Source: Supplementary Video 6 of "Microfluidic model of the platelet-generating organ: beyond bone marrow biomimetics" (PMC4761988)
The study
The authors perfuse human megakaryocytes, the large cells that give rise to blood platelets, through a PDMS chip whose channels hold arrays of pillars coated with von Willebrand factor (VWF), and film how the cells behave under flow. The cells are grown for 12-14 days from umbilical cord blood cells.

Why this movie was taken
It gives a wide, low-magnification view of many pillars at once, from the beginning of the experiment. Three parallel channels run horizontally, separated by walls; the small regularly spaced objects are the pillars, on a hexagonal lattice tilted 10° from the channel axis. The same flow carries the cells in and shears them. No fluorescent marker is described; the image is greyscale (exact contrast mode not stated). The top-left arrow presumably gives the mean flow direction (left to right), as in the companion videos. The printed clock runs from 00:00:00 to 00:35:10 (read as h:min:s), about 10 s per frame over 212 frames. Scale bar 200 µm. The cell concentration for this movie is not stated.

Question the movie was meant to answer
What happens over time, and where, in the pillar-filled channels as megakaryocytes are perfused through them?

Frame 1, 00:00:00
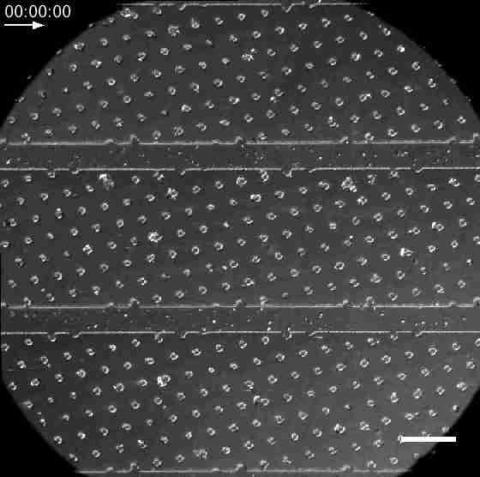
Megakaryocytes are the large polyploid cells that, in bone marrow, push extensions through sinusoid walls into the blood, where flow helps draw them into proplatelets that break up into platelets. This chip replaces that vessel interface with VWF-coated pillars. From other work, the A1 domain of VWF binds GPIb-IX-V on the megakaryocyte surface, a bond quick enough to catch a cell from flow, and integrin αIIbβ3 can then firm up the hold. A captured cell is anchored at one side while the fluid pulls on the rest, so drag could stretch it downstream, with its microtubules and membrane reserves supplying the length. The tilted lattice should keep cells from slipping down open lanes and so raise their chance of hitting a pillar. The experiment tests where cells are captured, and whether they elongate and shed fragments while new cells keep arriving.

At the start, the system is close to unloaded. Most pillars in all three channels show only their own small outline, with open fluid between them. A few carry irregular bright clumps, probably megakaryocytes or small aggregates already caught, though debris cannot be excluded at this magnification. No long downstream extensions are evident, so capture has barely begun and any elongation lies ahead.

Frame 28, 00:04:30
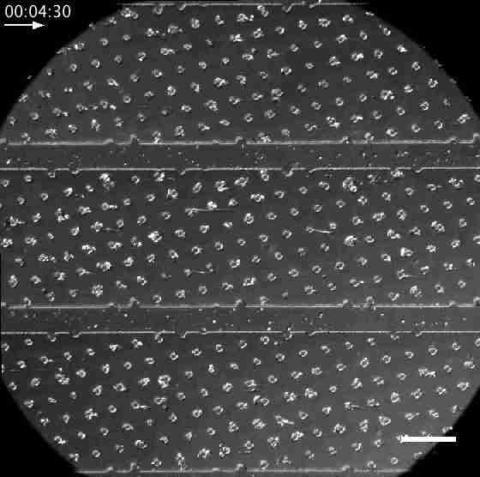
Megakaryocytes are now being captured throughout the array, and some have begun to stretch. New cells lodge on pillars in all three channels, most densely in the upstream part of the middle one, and many remain in successive views, so their hold withstands the drag, probably through GPIb-VWF bonds, perhaps reinforced by αIIbβ3.

Elongation follows capture within minutes. One cell in the middle channel has a short tail by about 2:20 that reaches roughly 150 µm at 4:30, an average of about 1 µm/s. In static cultures, microtubule-driven proplatelets lengthen by about 1 µm per minute, so drag is probably doing most of the pulling here, drawing out internal membrane reserves while microtubules slide and align. Several other cells bear shorter threads, all pointing downstream, which supports the arrow as flow direction. Many captured cells stay compact, perhaps because they are less mature or more shielded. I see no clear release of fragments yet.

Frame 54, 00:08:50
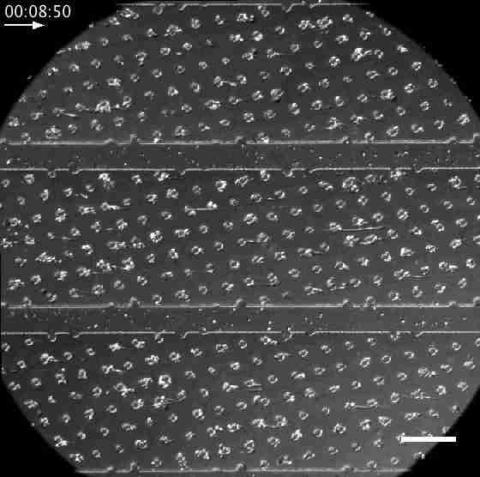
Capture continues in all three channels, and the stretched megakaryocytes now show how their mass is redistributed. The long extension followed earlier keeps its bright proximal part, which shortens from about 6:40 until it ends near the next pillar. Farther along the same line a much finer strand is visible from about 6:10, roughly 350 µm from the starting pillar at 7:40 and broken into faint swellings by 8:50. If it is the same cell, the tail has not simply snapped off: it has thinned into something like a beaded proplatelet, too fine to follow continuously. A neighbouring cell's thread nearer the lower wall thins and is gone by 8:50, so that cell either detached or was drawn out below visibility.

Farther downstream, another middle-channel cell moves its bulk rather than its anchor. Its thick part slides past the next pillar, while a thin strand still leads back to the first one. Its tip advances by about 200 µm between 4:30 and 8:50, near 0.8 µm/s. The VWF contact therefore probably shrinks to a tether on which drag hauls the cell body downstream, instead of letting go and being recaught.

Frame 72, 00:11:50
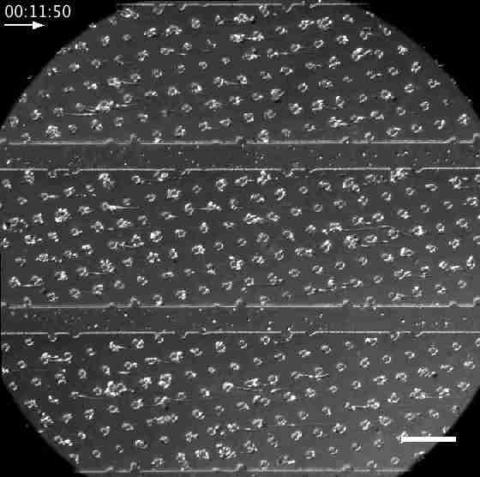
Elongation is becoming more frequent among the captured megakaryocytes as capture goes on: threads increase in all three channels, though many cells stay compact. In the upstream part of the lower channel, a thread already about 55 µm long at 10:20 reaches about 105 µm by 11:50, near 0.5 µm/s, again too fast for microtubule sliding alone. A cell upstream in the upper channel lengthens while its thick middle slides away from the pillar on a thin strand, as in the middle-channel cell seen earlier.

Another lower-channel cell now spans to the next pillar, so an extension may gain a second VWF foothold. Nearby, a short dense segment stays in the open fluid downstream of a pillar for more than a minute. It is probably tethered by a strand too thin to resolve. The long middle-channel thread looks thinner but extends farther, its tail bending around the next pillar.

Clusters form in two ways. One builds on a lower-channel pillar after 10:20. Another appears complete between 11:30 and 11:40, filling the gap between two lower-channel pillars, so some aggregates probably arrive intact rather than assembling on the pillar. Fragment release remains unproven.

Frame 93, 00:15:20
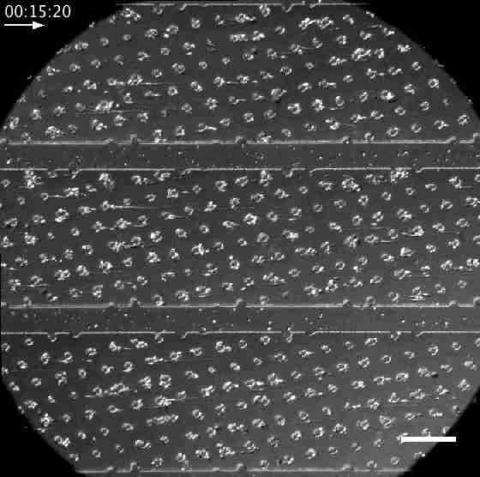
The array is still gaining captured megakaryocytes in all three channels, but older extensions are now being lost alongside. An upstream middle-channel cell draws its tail from about 120 to 215 µm by 13:10, about 1.2 µm/s, then lengthens only slowly, to roughly 250 µm. Its bulky end beside the pillar has slimmed, so the cell body is probably feeding cytoplasm and internal membrane into the tail. An upper-channel cell that had reached about the next pillar now extends well past it.

A lower-channel bridge between two neighbouring pillars parts between 15:00 and 15:10. Its material stays on the second pillar, so the upstream hold failed while the downstream VWF contact kept the cell. Just beyond, a dense segment creeps downstream at about 0.5 µm/s, probably a swelling drawn out on a fine tether from the same site. Farther downstream in this channel another extension has disappeared, and the long middle-channel thread is barely visible. The first lower-channel clump has loosened into a row, whereas the aggregate that arrived intact has not changed.

Thinning, rupture or whole-cell detachment could explain the losses; platelet or proplatelet release remains an inference.

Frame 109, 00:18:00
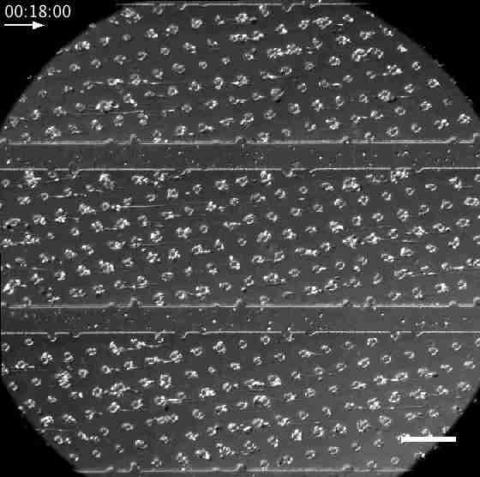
Individual megakaryocytes move through retention, thinning and loss, while the net gain of captured cells slows in the upper and middle channels, as if arrivals and losses there were nearing balance. The long upstream middle-channel cell persists. Its clearly visible tail no longer lengthens, but a much fainter line continues past it, so the far end may still be thinning and advancing. Its upstream end is a small dense knot just downstream of the pillar, with the tail trailing from it. This is probably the remnant cell body, perhaps nucleus-rich, hanging on a narrow strand. A second fine thread now runs downstream a row closer to the lower wall, reaching over 150 µm beyond its dense end by 17:10. Nearer the lower wall, a thread still visible at 15:50 is gone by 16:10, suggesting that final failure is abrupt.

Capture offsets these losses. A clump enlarges on an upstream lower-channel pillar by about 16:10 and remains through 18:00, and an upper-channel cluster fills out along neighbouring pillars. Farther downstream in the middle channel, one tangle of threads disappears while a separate extension becomes prominent. Released fragments remain unresolved.

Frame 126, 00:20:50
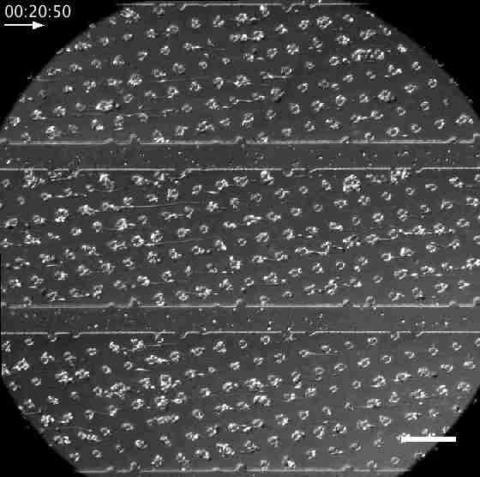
Established extensions, rather than a newly started one, now carry the story: the cell bodies begin to leave their pillars. In the upstream middle channel, the second fine thread lengthens until it trails about 200 µm or more beyond its dense end by 20:50. From about 19:40 that dense end itself edges downstream, by roughly 30 µm, at about 0.4 µm/s. The pull of the flow on a long tail probably grows with its length, so the tail may be dragging the cell body off its anchor and lengthening the tether behind it.

The older long cell in the adjacent row now reaches about 350 µm, and its dense knot still lies close to the pillar, so neighbouring cells under similar flow hold differently. That could reflect a larger VWF contact or a stiffer tether. In the upper channel a small swelling moves in the same way along its own strand.

Elsewhere, an upper-channel cluster bridging neighbouring pillars has largely broken up, while a clump grows on a pillar near the middle channel's upper wall. Clustering is thus reversible, but whether departing material is whole cells or proplatelets remains unresolved.

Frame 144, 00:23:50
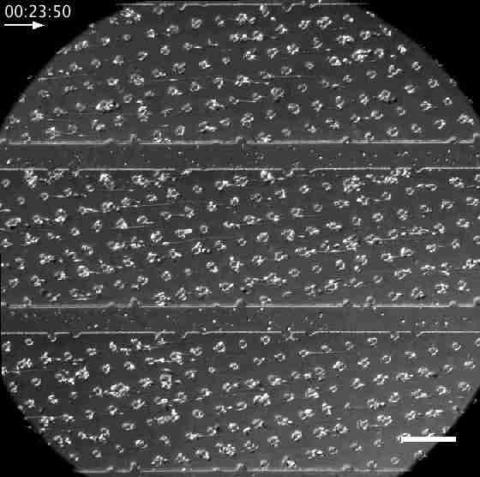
The captured megakaryocytes keep turning over, and slow creep is now clearly a general behaviour. In the upstream lower channel, a short dense segment inches downstream by roughly 75 µm between about 20:50 and 23:20, near 0.5 µm/s. The dense end of the younger middle-channel thread moves about 55 µm by 23:50, near 0.3 µm/s, and two swellings in the upper channel drift at about 0.2-0.3 µm/s. Freely suspended material would be swept away much faster. In a companion close-up from the same device, a cell body slides away from its pillar on a thin strand while its tail lengthens, so tethered cell bodies or proplatelet swellings are the likeliest reading here. Rolling on weak GPIb-VWF bonds is less likely, because the swellings travel through open fluid between pillars.

The lower-channel segment is faint by 23:50, so I cannot tell thinning from loss. The younger middle-channel tail reaches farther downstream though faint. The older one persists without clear lengthening, perhaps because its membrane reserve is nearly spent.

The clump near the upper wall has spread into a looser row, and an upper-channel cluster has thinned, so cell-to-cell hold also appears weak. Fragment release is still unresolved.

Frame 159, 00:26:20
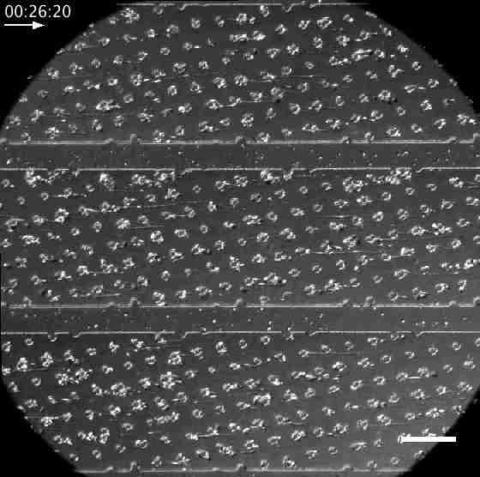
A stretched megakaryocyte now ends by leaving in one piece. In the upstream middle channel, the dense end of the younger thread creeps until 25:20, then jumps about 40 µm by 25:30 with its long tail still attached and no strand visible behind it. By 25:40 body and tail are both gone. The upstream tether probably failed, so what departs is a large cell remnant with its proplatelet-like tail, not a single platelet. Its older neighbour keeps its hold.

Beside the lower wall of the middle channel, a captured cell's tail tip advances steadily rather than in a burst, from about 80 to 170 µm between 24:40 and 26:20, near 0.9 µm/s. Farther downstream, a lower-channel thread lengthens from about 135 to 185 µm.

Near the upper wall of the lower channel, a thick thread of about 130 µm prominent at 26:00 is gone by 26:10, leaving a compact body at the pillar. This favours rupture of the tail close to its base. A beaded strand just below it survives, its swellings only creeping. Clumps enlarge on two pillars nearby, so capture still replaces losses.

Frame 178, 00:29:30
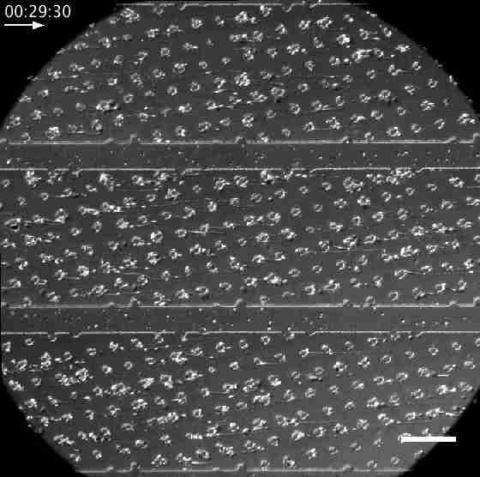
The megakaryocytes stay in capture-and-loss turnover, and threads thin unevenly before they fail. In the upstream middle channel near the lower wall, a cell carries a thread of about 200 µm by 28:00-28:30. By 29:10 the stretch next to the pillar has almost vanished. A slender denser segment still lies downstream, barely moved, with a fine line running on past the next pillar. Material that had broken free would have been swept off, so this is probably one cell whose upstream part has become a tether too thin to see, rather than a thread in pieces. Separate small swellings in the row above make it look fragmented.

Nearby, the pace is quite different. A clump on a pillar at 29:10 begins to stretch by 29:20, and ten seconds later its dense body lies against the next pillar with a tail ahead, about 150 µm in all. Either an anchored cell yielded suddenly or most of its contacts failed together.

A downstream lower-channel thread stays traceable as a faint line past the next pillar, where another cell has lodged. Clumps in the upstream lower channel loosen while others grow on an upper-channel and a downstream middle-channel pillar, so captured cells redistribute without blocking the array.

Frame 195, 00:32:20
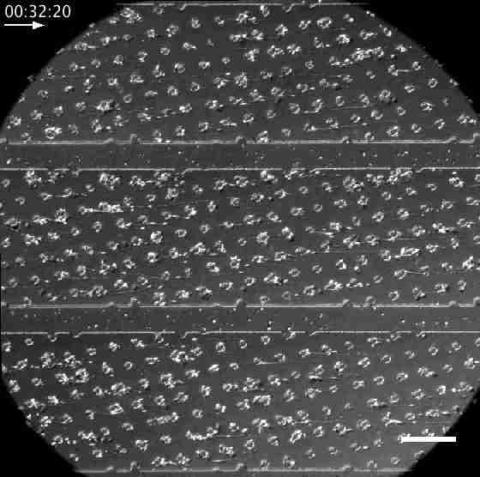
A megakaryocyte runs through its last stages within a minute. The middle-channel cell that had just begun to stretch has its dense body abreast of the next pillar at 30:00, beyond it at 30:10, and well into open fluid at 30:20, moving at about 3 µm/s with a tail of more than 100 µm ahead. At 30:30 it is gone. Free material should leave far faster, so its tether was probably still paying out until 30:20 and then failed, releasing body and tail together. Many other captured cells creep ten times more slowly, so anchor strength seems to set the outcome.

A lower-channel cell shows the opposite: its thick base and a tail reaching almost to the next pillar hold through 32:20 with little change. Farther downstream in the middle channel, a new extension of roughly 100 µm is evident.

Clusters vary as well. In the upstream lower channel, cells gather again by 30:00 around pillars whose clumps had loosened, and the cluster persists with changing shape. In the downstream upper channel, a row across neighbouring pillars fills in but keeps its overall length of about 190 µm. A large clump midway along the upper channel shrinks, so cell-to-cell hold remains reversible. Platelet formation is not resolved.

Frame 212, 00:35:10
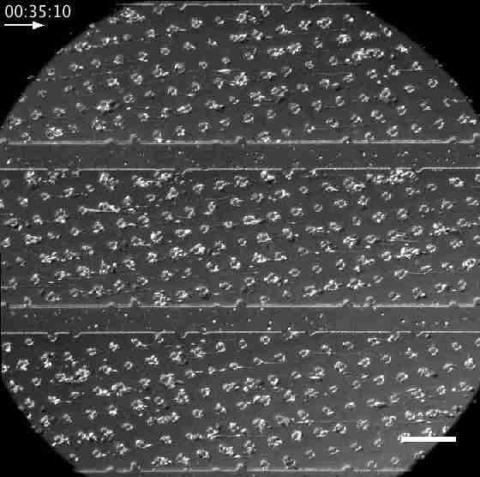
The megakaryocytes end the recording in turnover at a nearly steady level: the amount of material on the pillars has barely changed since the last interval, although individual sites keep changing. In the downstream upper channel, a thread near the lower wall still clear at 33:10 has gone by 34:10. Yet other structures endure. The lower-channel cell whose tail reaches almost to the next pillar is still in place at 35:10, and the clustered row in the downstream upper channel keeps its main body. Some adhesions therefore outlast the drag for many minutes while neighbours fail.

Meanwhile, cells gather along a row of pillars in the upstream middle channel, and a downstream lower-channel cluster draws out. Of two neighbouring clumps in the upstream lower channel, one spreads downstream by about 34:00 and then thins, while the other persists as a looser row; drag probably overcomes weaker cell-to-cell contacts first.

After 35 minutes, the pillars carry many more cells, yet open lanes remain. The movie supports repeated capture, drag-assisted elongation and loss; whether the lost material becomes platelets remains unresolved.

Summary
VWF-coated pillars catch megakaryocytes from flow, probably through GPIb-IX-V, perhaps reinforced by αIIbβ3. Drag then pulls on the anchored cells. At 00:00 most pillars look bare. By 4:30 cells are captured in all three channels and some trail threads downstream, one reaching about 150 µm. Tails lengthen at about 0.5-1.2 µm/s, far above the roughly 1 µm/min of static proplatelet growth, so drag probably does most of the pulling while membrane reserves supply length.

Captured material rises steeply at first. It approaches a plateau at about 15-18 minutes in the upper and middle channels, later in the lower one, so capture and loss come near to balance. Meanwhile dense cell bodies or swellings leave their pillars and creep downstream at about 0.2-0.5 µm/s, probably on thin tethers. One upstream middle-channel tail reaches about 350 µm by 20:50. At 25:20-25:40 and 30:00-30:30, a body with its tail speeds up to 3-4 µm/s and vanishes. Other cells and clusters hold to 35:10, and open lanes remain.

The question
The movie largely answers it. Comparing 00:00, 11:50 and 35:10 shows megakaryocytes accumulating on pillars in all three channels, with threads running downstream from captured cells. Measured coverage, which is not a cell count, then levels off while individual sites keep changing. Position matters, but not uniformly: by the end the upstream third of the lower channel carries almost twice the material of its downstream third. The middle channel shows only a small upstream excess and the upper channel the reverse.

Losses take more than one form. A body and tail leave together at 25:40 and 30:30. At 26:10 a thread disappears and leaves a compact body behind, which fits rupture. Close-up companion movies show beaded tails rupturing in this device. Here, unlabelled low-magnification views every 10 s cannot show whether the pieces are platelets, and no uncoated control tests VWF's role.

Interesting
First, cell bodies creep away from their pillars over minutes. A companion close-up shows a cell body doing this on a strand, so the VWF contact may shrink to a tether that lengthens under load. I am confident of the motion, less of the tether's nature. Membrane and tubulin labels would show whether it is a bare membrane tube or a microtubule-filled shaft.

Second, failure is preceded by acceleration in two cells: about 0.3 to 4 µm/s in one, and about 3 µm/s in another just before loss. Drag on a longer tail may overload a weakening anchor. Confidence is moderate, from two events. Imaging every 0.1 s at several flow rates, with partial GPIb or αIIbβ3 blockade, would test it.

Third, one cluster appears complete between two lower-channel pillars within 10 s (11:30-11:40) and stays, whereas others assemble, loosen and regrow. Some aggregates probably form before reaching the pillars. Confidence is moderate; filtering the suspension or labelling two cell batches in different dyes would separate arrival from assembly.

